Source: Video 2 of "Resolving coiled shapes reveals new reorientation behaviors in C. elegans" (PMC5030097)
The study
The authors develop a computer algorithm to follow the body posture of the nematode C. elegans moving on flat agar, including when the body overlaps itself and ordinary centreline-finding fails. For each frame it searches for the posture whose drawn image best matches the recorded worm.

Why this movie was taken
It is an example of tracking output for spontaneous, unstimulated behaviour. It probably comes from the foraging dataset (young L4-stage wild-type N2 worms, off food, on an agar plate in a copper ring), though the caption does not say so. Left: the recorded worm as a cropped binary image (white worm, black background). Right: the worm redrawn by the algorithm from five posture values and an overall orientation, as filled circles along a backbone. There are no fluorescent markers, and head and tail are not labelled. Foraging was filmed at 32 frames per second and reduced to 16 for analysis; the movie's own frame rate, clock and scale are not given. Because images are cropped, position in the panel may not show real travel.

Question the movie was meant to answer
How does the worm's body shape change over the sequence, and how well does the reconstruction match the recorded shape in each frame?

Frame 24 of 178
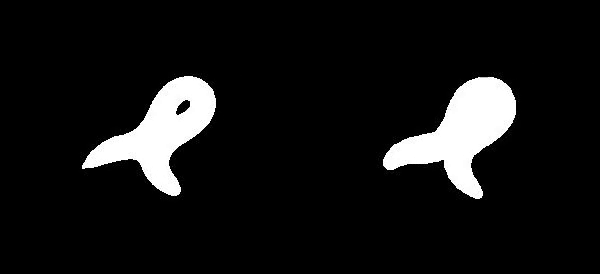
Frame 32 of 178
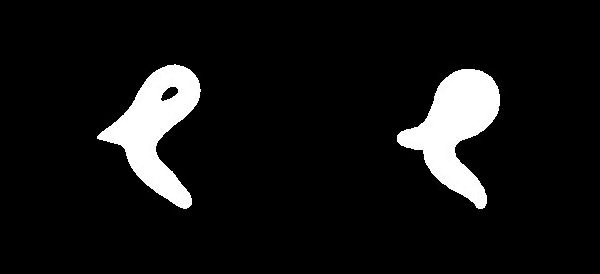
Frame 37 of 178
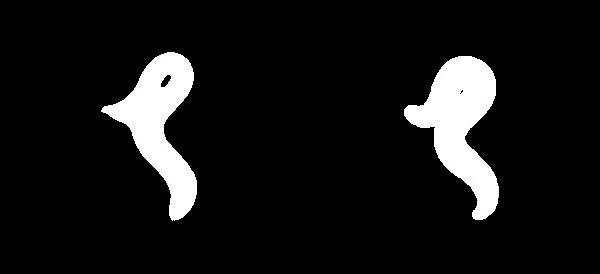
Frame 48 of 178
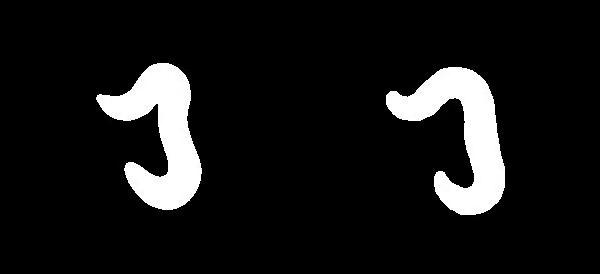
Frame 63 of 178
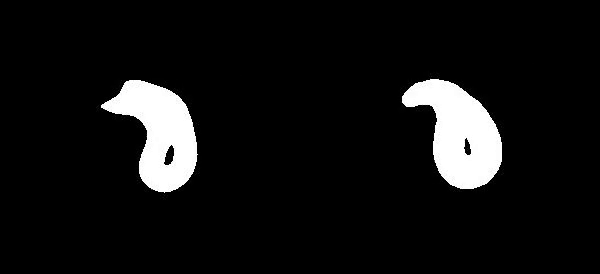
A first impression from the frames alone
An uncrossed omega and two crossing turns all bend to the same body side. Seen: traced from the probable head, all three loops wind the same way. In the first the head comes out on the side it entered (frames 16-24). In the later two it comes out across the rear body (frames 63-71 and 122-132). Established: omega turns are mainly ventral, and crossing delta-type turns are reported as mainly dorsal. Inference: either one of these turns is an exception, or crossing depends on bend depth and how far forward propulsion carries the head, not only on side. The background does not explain this.

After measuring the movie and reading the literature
Shallow and crossing worm turns bend one way
In this one movie a worm makes three deep loops that all bend to the same side, at least one of them with its head crossing its own body, and this is what the source paper reports: both kinds of turn bend toward the belly, and only the final direction differs.

The first reader saw one uncrossed omega turn and two crossing turns, all winding the same way, and thought this conflicted with crossing (delta) turns being mainly dorsal.

Three tests come first because they failed or could not be run. The movie does not mark the ventral side. Around frames 66-72 the backward fit and the recorded-silhouette fit swap head and tail, and the backward one fits better than the forward one (residual 14-23 against 32-45), so the crossing in the second loop is probable, not proved. The third loop was fitted only on the worm redrawn by the authors' algorithm.

The winding holds: in 3 of 3 loops, and in 49 of 49 listed frames, clockwise turning from tail to head exceeds counter-clockwise turning. In the first loop it peaks at 245 degrees, the centreline does not cross itself in 11 of 12 listed frames, and the loop opens by frames 48-50. In the second it reaches 382 degrees, and by eye a blunt tip emerges across the rear body at frames 61-71 while the pointed tail tip stays on the left. The worm then backs up a little, still bent the same way and uncrossed. In the third it reaches 398 degrees and the centreline crosses in 14 of 14 listed frames from 117 to 154. Moment by moment, depth does not separate crossing from not crossing: uncrossed frames reach 324 degrees and crossing ones fall to 257. Only the peaks differ.

The interpretation fails because its premise is wrong. The source paper says both turn types are ventral bends, and that delta turns give a dorsal final heading by over-turning through the ventral side. Figure 4A shows two extra peaks in the turning mode, both ventral; 4B shows the uncrossed and crossing forms; the first supplement shows pulses of the same sign differing in size. Same side, deeper peak and crossing head is therefore the published pattern. Later work also names deep ventral delta turns. The reader's alternative, depth rather than side, is close to the authors' own account; the part about forward propulsion is untested here.

The two other movies each show one uncrossed omega and no crossing turn, so they neither repeat nor contradict it. I did not open Figures 1-3 or their two supplements and have no calls left.

Seen: the shared winding. Inferred: that the side is ventral. Untested: cause. What remains is one bout, which contradicts nothing, so I score it low.

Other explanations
1. Head and tail are swapped around frames 66-74, so loop 2 may not cross. For: the backward and left-panel fits swap the ends, and the backward fit has the lower residual there. Against: the forward fit starts from an open posture with both ends known (frame 50), the left tip stays pointed to about frame 71, and the net turning stays clockwise even in the swapped fit. About 12%. It would leave the same-side result standing, with one crossing turn instead of two.
2. One loop is a dorsal exception, or the worm rolled between turns. For: a silhouette has no dorsal-ventral marker, so a roll cannot be tested. Against: the dominant bend never changes sign in the listed frames. About 3%.
3. The first loop also crosses. Against: both panels fit an uncrossed curve apart from frame 14, and the loop opens at frames 48-50 without the head being withdrawn. About 2%.
4. All three are dorsal turns. Not excluded by this movie, but Fig. 4A shows almost no dorsal bends of that amplitude. About 2%.

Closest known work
PMC5030097 (opened; source paper): the same finding at population scale (12 worms, 348 delta turns averaged in Fig. 4 supplement 1); in what I read it does not trace this bout turn by turn. PMC11317559 (opened by keyword): names 'deep ventral delta-turns' and 'reversals followed by shallow Omega-turns' as separate pirouette states, and pirouettes as sequences of reversals and turns; does not trace this bout in the passages read. PMC8078761 (opened by keyword): discusses omega and delta turns under 'deep ventral turns', delta not observed on food. Left as new: nothing beyond the description of one bout.

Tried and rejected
Hole and area measurements did not settle winding. Random single-frame global fits gave many false coils of either sign and were dropped. The forward fit lost the protruding tail at about frames 86-105 (residual up to about 113), so the backward fit was used there. After frame 157 the fit is unreliable (residual up to about 105) and was not used; by eye the worm backs out with the same winding. Checks failed with code errors. The outline of the recorded worm at frames 124-134 lacks the notch seen in the redrawn worm, so the redrawing is imperfect just where loop 3 crosses.

